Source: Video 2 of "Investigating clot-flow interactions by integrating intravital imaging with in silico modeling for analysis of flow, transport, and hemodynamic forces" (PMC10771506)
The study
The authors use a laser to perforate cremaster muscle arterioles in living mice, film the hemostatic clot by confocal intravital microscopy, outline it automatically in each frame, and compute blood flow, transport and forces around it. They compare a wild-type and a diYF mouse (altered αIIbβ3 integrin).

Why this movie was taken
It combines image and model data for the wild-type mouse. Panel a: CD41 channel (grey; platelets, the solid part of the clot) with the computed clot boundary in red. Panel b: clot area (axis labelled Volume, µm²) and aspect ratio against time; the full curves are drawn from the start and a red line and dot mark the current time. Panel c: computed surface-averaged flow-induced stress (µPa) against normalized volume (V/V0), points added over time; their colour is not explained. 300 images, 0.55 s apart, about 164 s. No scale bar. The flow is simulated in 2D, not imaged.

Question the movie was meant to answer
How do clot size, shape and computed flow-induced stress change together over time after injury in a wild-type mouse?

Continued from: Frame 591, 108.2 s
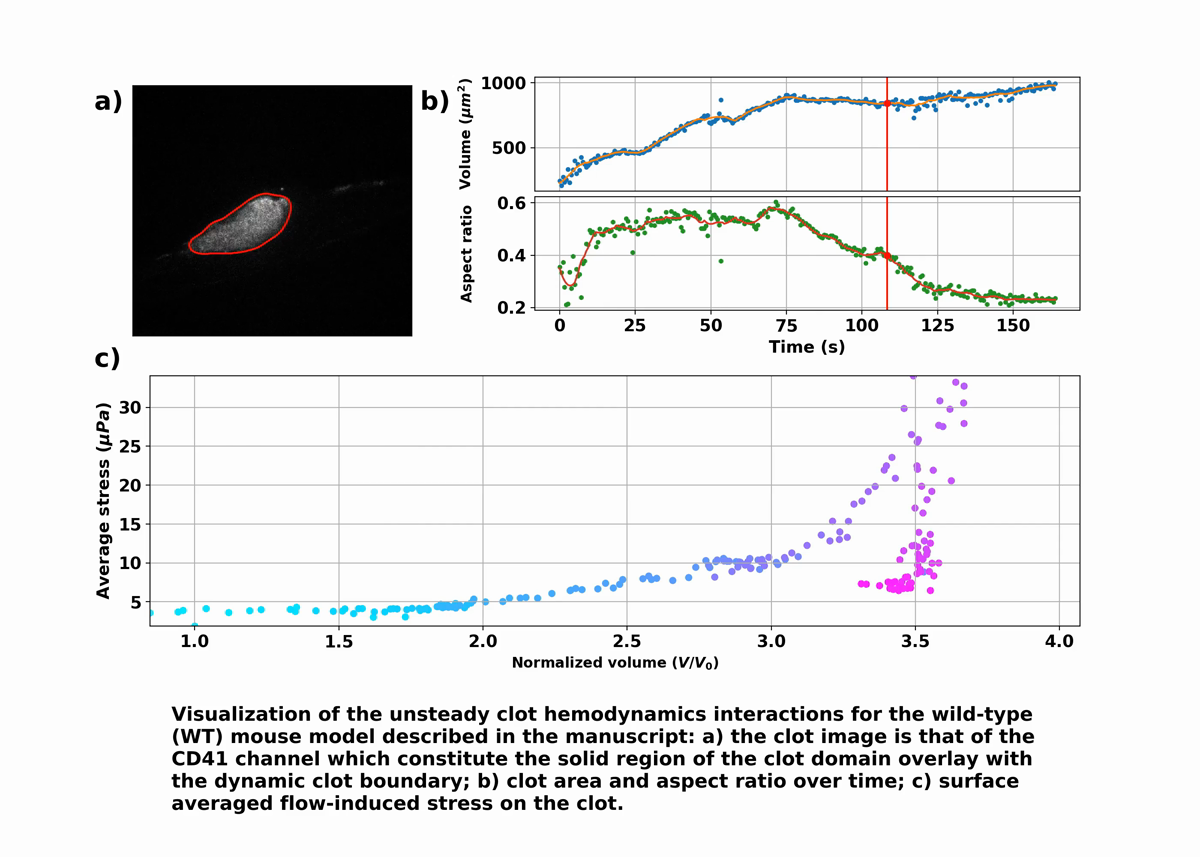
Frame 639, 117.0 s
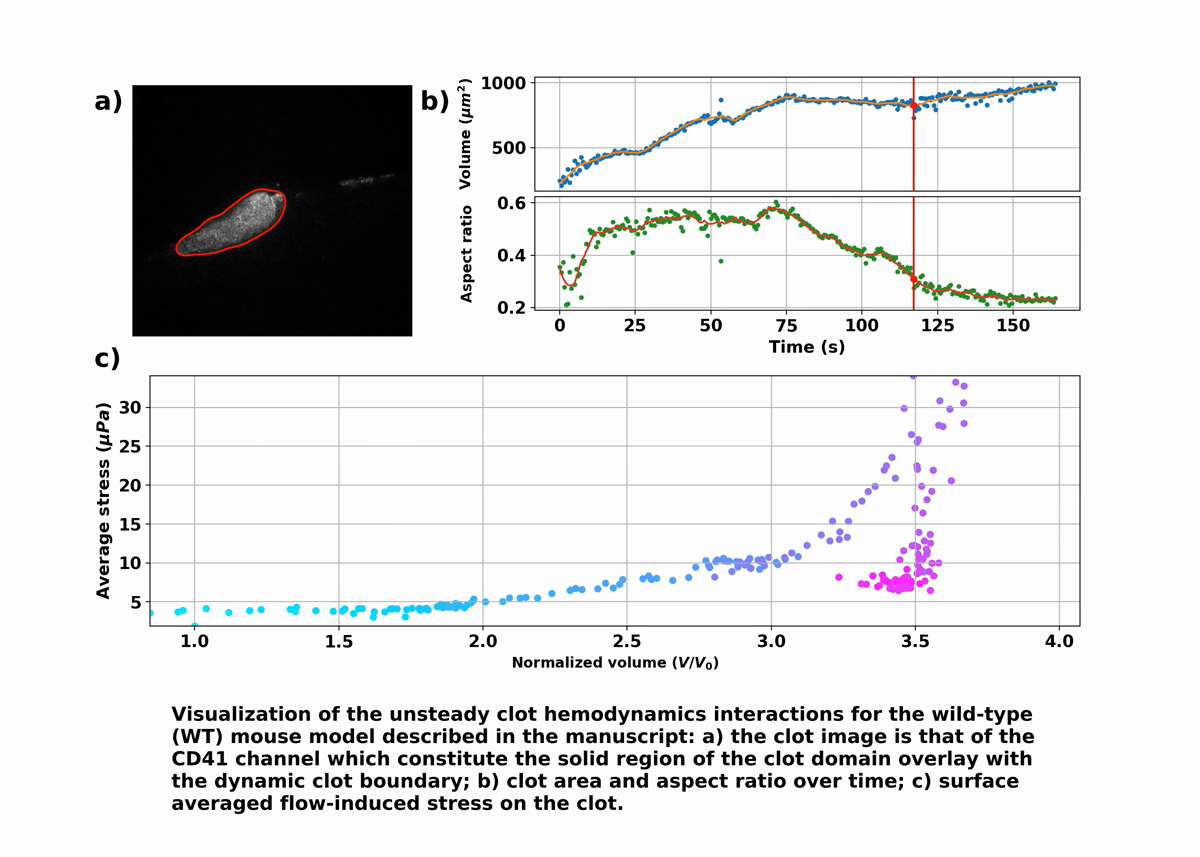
The wild-type plug starts stretching along the wall again, so the earlier stall was only a pause and any resistance to deformation was temporary. The tapered end advances and narrows while the lumen-facing flank draws back, and aspect ratio falls from about 0.40 to 0.31. Smoothed area slips only slightly, from about 840 to 825 µm², and CD41 signal summed over the plug hardly changes, so rearrangement outweighs net platelet loss. Platelet contacts are probably sliding or re-forming under flow, although loss from the flank with capture at the tip could look similar.

In the last scan the held spot beside the blunt end and the near-wall streak shift with the plug, by roughly 2 µm, so much of the final retreat of the blunt end and lumen-facing flank is tissue movement; the tip had already advanced well beyond this shift. CD41 signal is weaker and patchier in the taper, perhaps because the mass there is thinner or looser.

Computed stress stays mostly near 7–8.5 µPa at V/V0 of about 3.2–3.5. Further flattening therefore brings little extra relief, as expected once the modelled channel is no longer tightly constricted.

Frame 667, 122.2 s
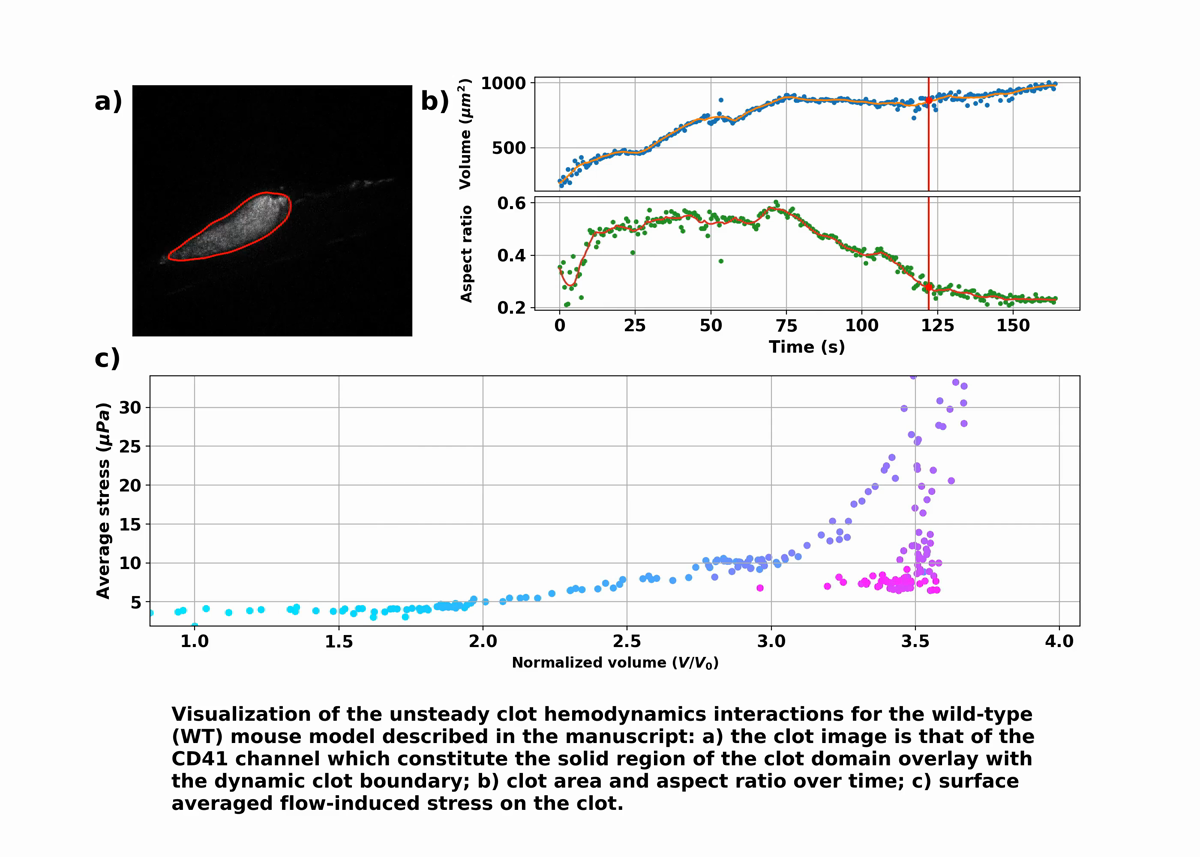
The wild-type plug keeps stretching along the wall, now with a small gain in outlined area, from about 825 to 865 µm² smoothed. Aspect ratio falls more slowly, from about 0.31 to 0.28. The tapered end advances gradually and sharpens. The blunt end also moves outward, mostly along with the held spot beside it as the tissue shifts back, so drift explains much of that movement.

The area gain is not matched by more CD41: signal summed over the plug falls by about a tenth. The plug is therefore probably spreading its existing platelets over a larger area rather than clearly adding to them, though the held spot also dims, so a focal shift may hide some arrivals. A small CD41 patch lies just beyond the tip in the last scan; these platelets may be newly held or drawn from the body.

Computed stress stays near 6.5–8 µPa at V/V0 up to about 3.6. A lone point near 2.97 has similar stress but no lasting plug loss, so outline scatter is likely. Extension along the wall thus adds little modelled load, unlike earlier growth into the lumen.

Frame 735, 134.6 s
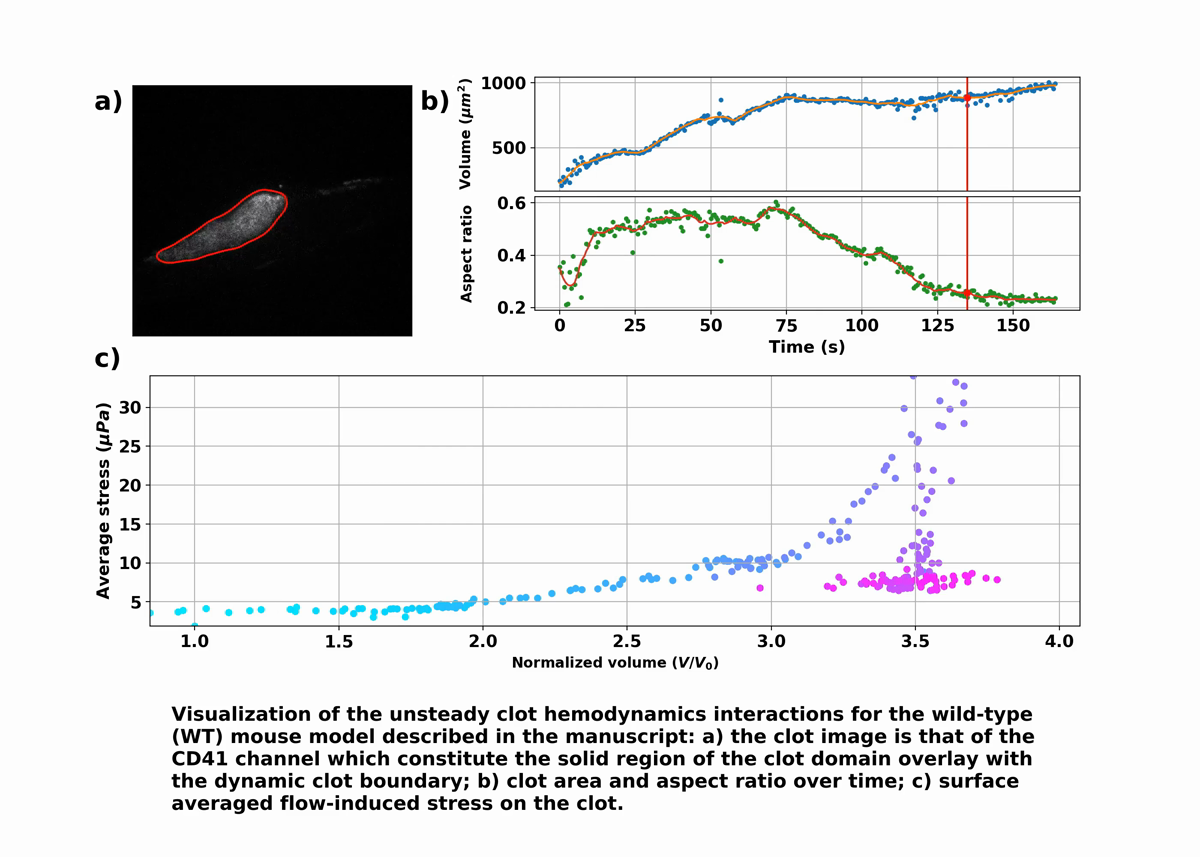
The wild-type plug keeps lengthening along the wall while its outlined area rises from about 865 to 885 µm², close to its level near 76 s, and aspect ratio eases from about 0.28 to 0.26. The tip advances well beyond the slight shift of the held spot beside the blunt end, while that end draws back a little. The tip also turns from pointed to rounded, and faint CD41 signal remains beyond it.

Signal summed over the plug falls slightly although the held spot brightens, so a simple loss of focus or dye is a poor explanation. The low, wall-hugging extension is therefore probably a spreading and loosening of platelets already in the mass, with some exchange at the tip, rather than net accumulation. Platelets leaving this focal plane would look similar.

Computed stress stays near 7–8.5 µPa even as V/V0 reaches about 3.8, beyond the sizes that carried about 26–33 µPa when the plug was taller. A plug of equal or greater area thus bears roughly a quarter of that modelled load, strong support for protrusion into the lumen, rather than size, controlling stress.

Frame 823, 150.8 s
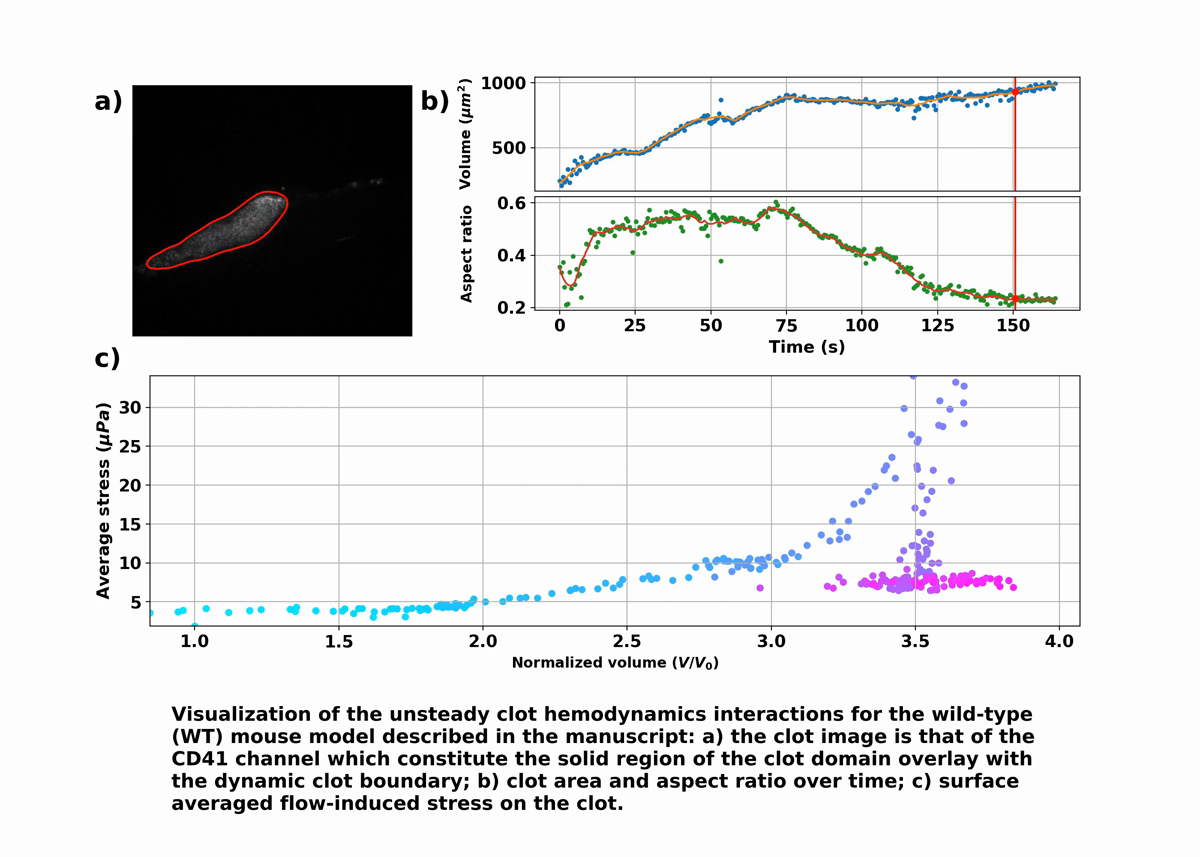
The wild-type plug keeps extending at its low end, still without a visible gain in total CD41 signal. The tip advances along the wall in an unsteady way, with brief retreats, while the blunt end stays put and the body thins only very slightly. Smoothed area rises from about 885 to 930 µm² as aspect ratio eases from about 0.26 to 0.23, yet signal summed over the plug stays flat or falls a little. During early growth, area and summed signal rose together, so this later expansion is probably not simple platelet accumulation. Platelets may be spreading into a looser layer, capture may be balanced by loss, or the outline may be including sparse platelets already lying beyond the tip; CD41 in one plane cannot separate these.

CD41 signal stays dim and speckled in the taper, so this layer is probably thin or loosely packed. The spot beside the blunt end persists, but the near-wall streak beyond it breaks up and changes between scans, so many of those platelets are probably only briefly held.

Computed stress remains about 7–8.5 µPa up to V/V0 near 3.85. Further wall-hugging extension therefore still adds almost no modelled load.

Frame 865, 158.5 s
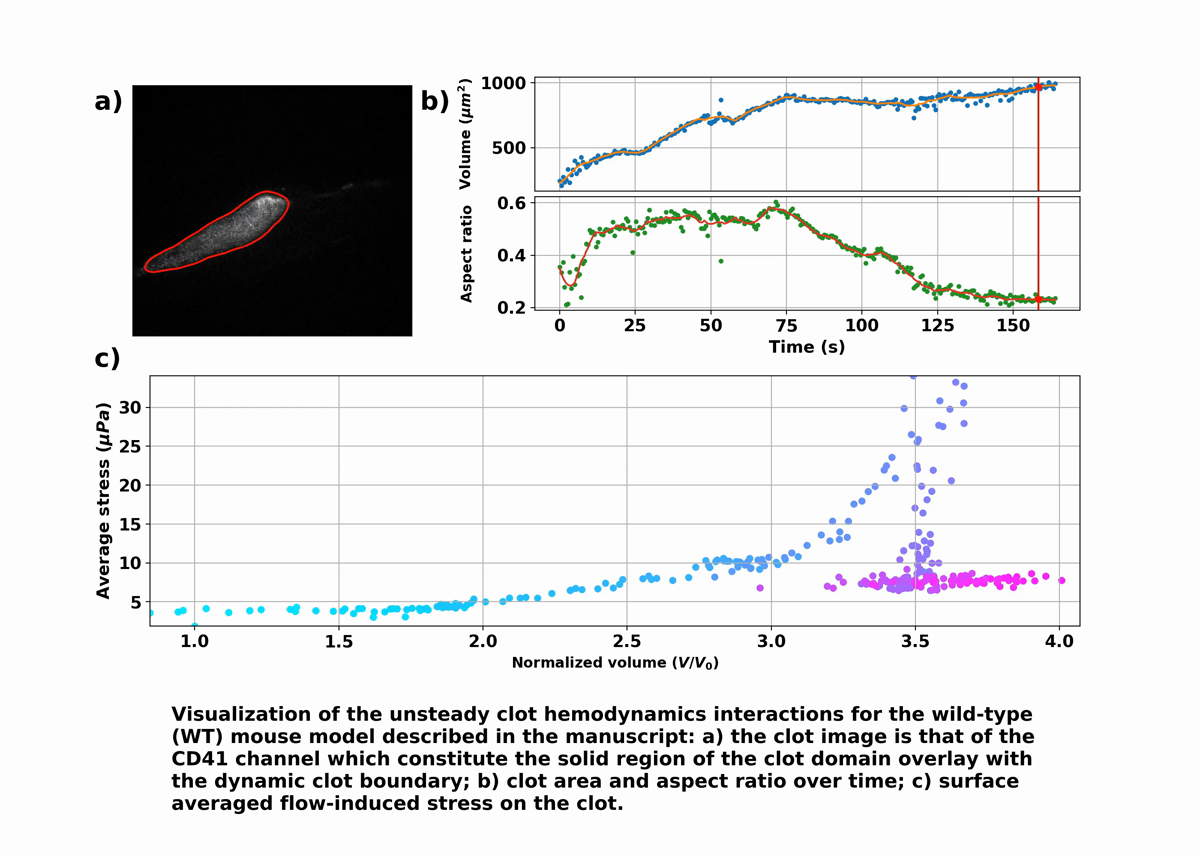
The wild-type plug keeps gaining outlined area, but its extension slows: smoothed area rises from about 930 to 970 µm² while aspect ratio stays near 0.23, ending its long fall. The tip creeps only slightly further and the blunt end holds within scan-to-scan variation, while the outline of the taper and midsection becomes a little fuller and smoother. Platelets may be binding the flanks of the thin, low layer laid down earlier. However, signal summed over the plug does not rise in step, and the body brightens only in the last scan, so outlined sparse platelets or a focal shift could account for much of the added area.

The spot beside the blunt end keeps its place, arguing against tissue drift, but it fades, which also suggests that focus is changing. The near-wall platelets beyond it change from separate spots to a smeared streak, as expected if many are moving or briefly held.

Computed stress remains about 7.5–9 µPa as V/V0 first reaches 4.0. This small thickening evidently does not re-narrow the modelled channel enough to raise the load much.

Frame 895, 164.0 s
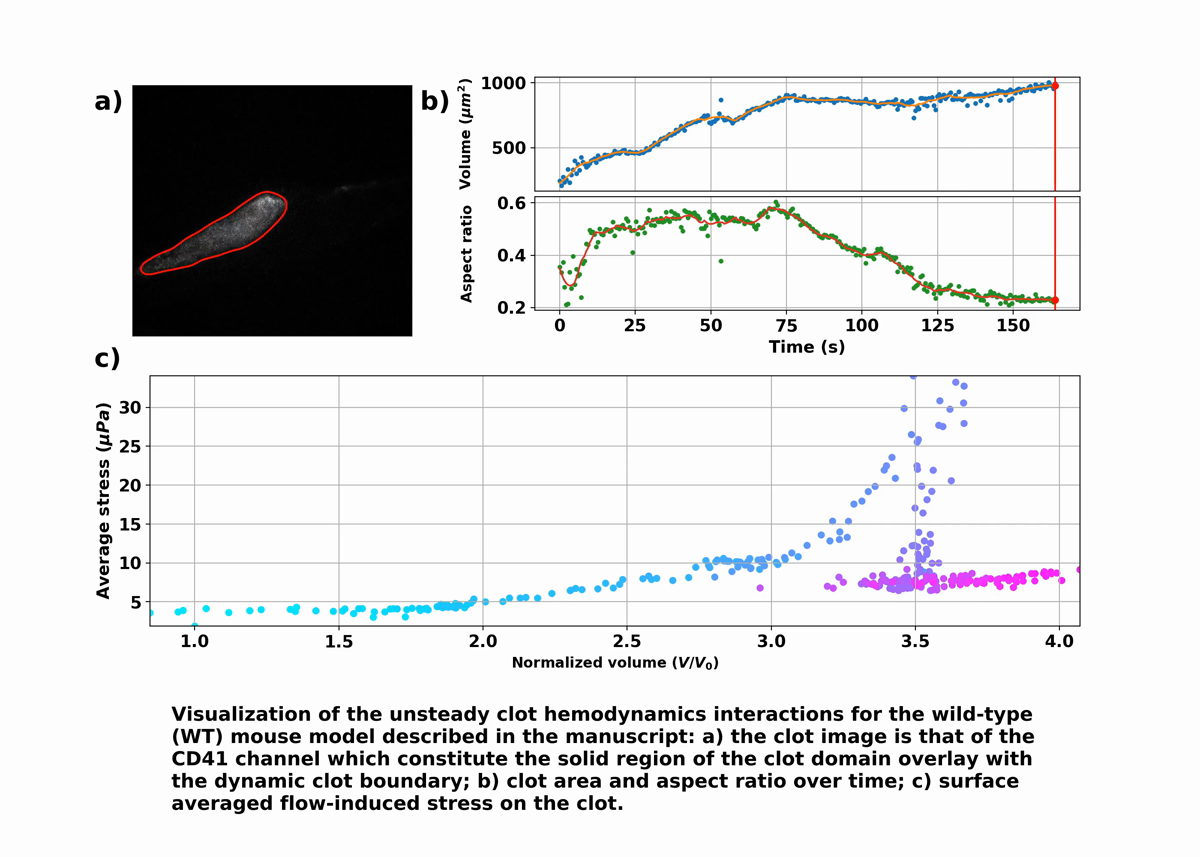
The wild-type plug ends the movie still anchored and slightly larger in outline, with smoothed area edging from about 970 to 980 µm² and aspect ratio near 0.23. The thickening seen just before does not continue: after about 161 s the tip creeps along the wall again and the taper narrows behind it. The blunt end retreats slightly, so part of the tip's advance may be a small shift of the whole mass. CD41 speckles already beyond the tip now fall inside the outline, and the body is dimmer, so some gain is probably sparse platelets being included rather than newly captured.

Computed stress edges up to about 8.5–9.2 µPa as V/V0 reaches 4.07. Size may still matter weakly, but the lumen-facing edge also moves out very slightly, so the two cannot be separated. Overall, stress rose steeply while the plug grew into the lumen, then fell as that edge withdrew, and stayed low despite further enlargement, supporting protrusion as the main control. Why the plug flattened, by flow drag, contraction or platelet exchange, stays unresolved without flow or activation markers.

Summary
A laser-injured arteriole in a wild-type mouse is plugged by platelets that stick at the wound and bind one another. From other work, this depends on collagen, ADP, thrombin and αIIbβ3; CD41 shows only where the platelets are. A small cluster in an outlined area of roughly 230 µm² became a dense mass of about 465 µm² by 20.9 s. Platelet accumulation paused until about 27 s, resumed, paused again near 48–57 s, then brought the plug to about 890 µm² by 76 s, while aspect ratio peaked near 0.58 around 70–72 s. Net growth then stopped for some 40 s as the plug flattened and lengthened along the presumed wall, probably because flow deformed a soft mass, although platelet exchange could look similar. From about 117 s the outline slowly enlarged again, mainly at its thin, dim taper, reaching about 980 µm² and aspect ratio 0.23 at 164.0 s. CD41 signal summed over the plug had risen with area until about 70 s, but then fell by about a third, so the late enlargement is better read as spreading or loosening than as clear platelet gain. The mass stayed anchored, with no large piece seen breaking away.

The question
Partly answered. The movie clearly shows how outlined area, shape and computed stress changed together, but not what caused the changes. Stress stayed near 4–5 µPa to 20.9 s, rose to 21–23 at 70.4 s and mostly 26–33 by 78.1 s as the plug grew into the lumen. It collapsed to about 12 by 86 s and to about 6.5–8.5 by 100–117 s, with area nearly constant, and was only about 9 at the largest area (164.0 s). While the plug grew, size and protrusion rose together and cannot be told apart. After 76 s stress followed the lumen-facing edge and hardly followed area, so protrusion predicts the modelled load better than size. The gap to the far wall was roughly 6 µm at the stress peak and 12 µm late on. Stress comes from a 2D simulation based on these outlines, so it is not an independent measurement. The µPa values lie far below usual arteriolar shear, so trends are safer than magnitudes. In the companion diYF movie the plug peaked near 660 µm² at about 28 s, lost a long thin end, shrank to about 470 µm² by 33 s and ended near 390 µm², with plotted stress only up to about 2.4 µPa. The wild-type plug kept its outlined area, but this is one clot of each kind in different vessels.

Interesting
1. Flattening begins around the time of peak modelled stress (70–78 s). The plug may yield under load, then shed that load by changing shape. But stress is computed from the outline, so its peak must nearly coincide with the turn from protruding to flattening whatever the cause; contraction or platelet exchange could contribute. Photoactivating patches of platelets while measuring flow, with and without a myosin inhibitor, would separate these.

2. Growth comes in bursts separated by pauses (about 20–27 and 48–57 s). Soluble agonists may build up and wash out, or capture and shedding may shift in balance. Summed CD41 signal does not grow during either pause, which supports both, though focus may have changed in the second. Volume imaging with P-selectin and fibrin markers, plus P2Y12 or thrombin inhibition, would test this.

3. Outlined area and CD41 content part company after about 70 s. The whole plug dims, and its taper stays dimmer than the anchored body throughout. The late taper may resemble the looser shell described around a dense, activated core in other thrombi (PMC13082137). A small held spot beside the plug kept its brightness between about 107 and 145 s, arguing against simple dye fading, but depth changes remain possible, so confidence is low. P-selectin labelling, z-stacks and single-platelet tracking would show whether taper platelets are less activated, newly captured or drawn from the body.

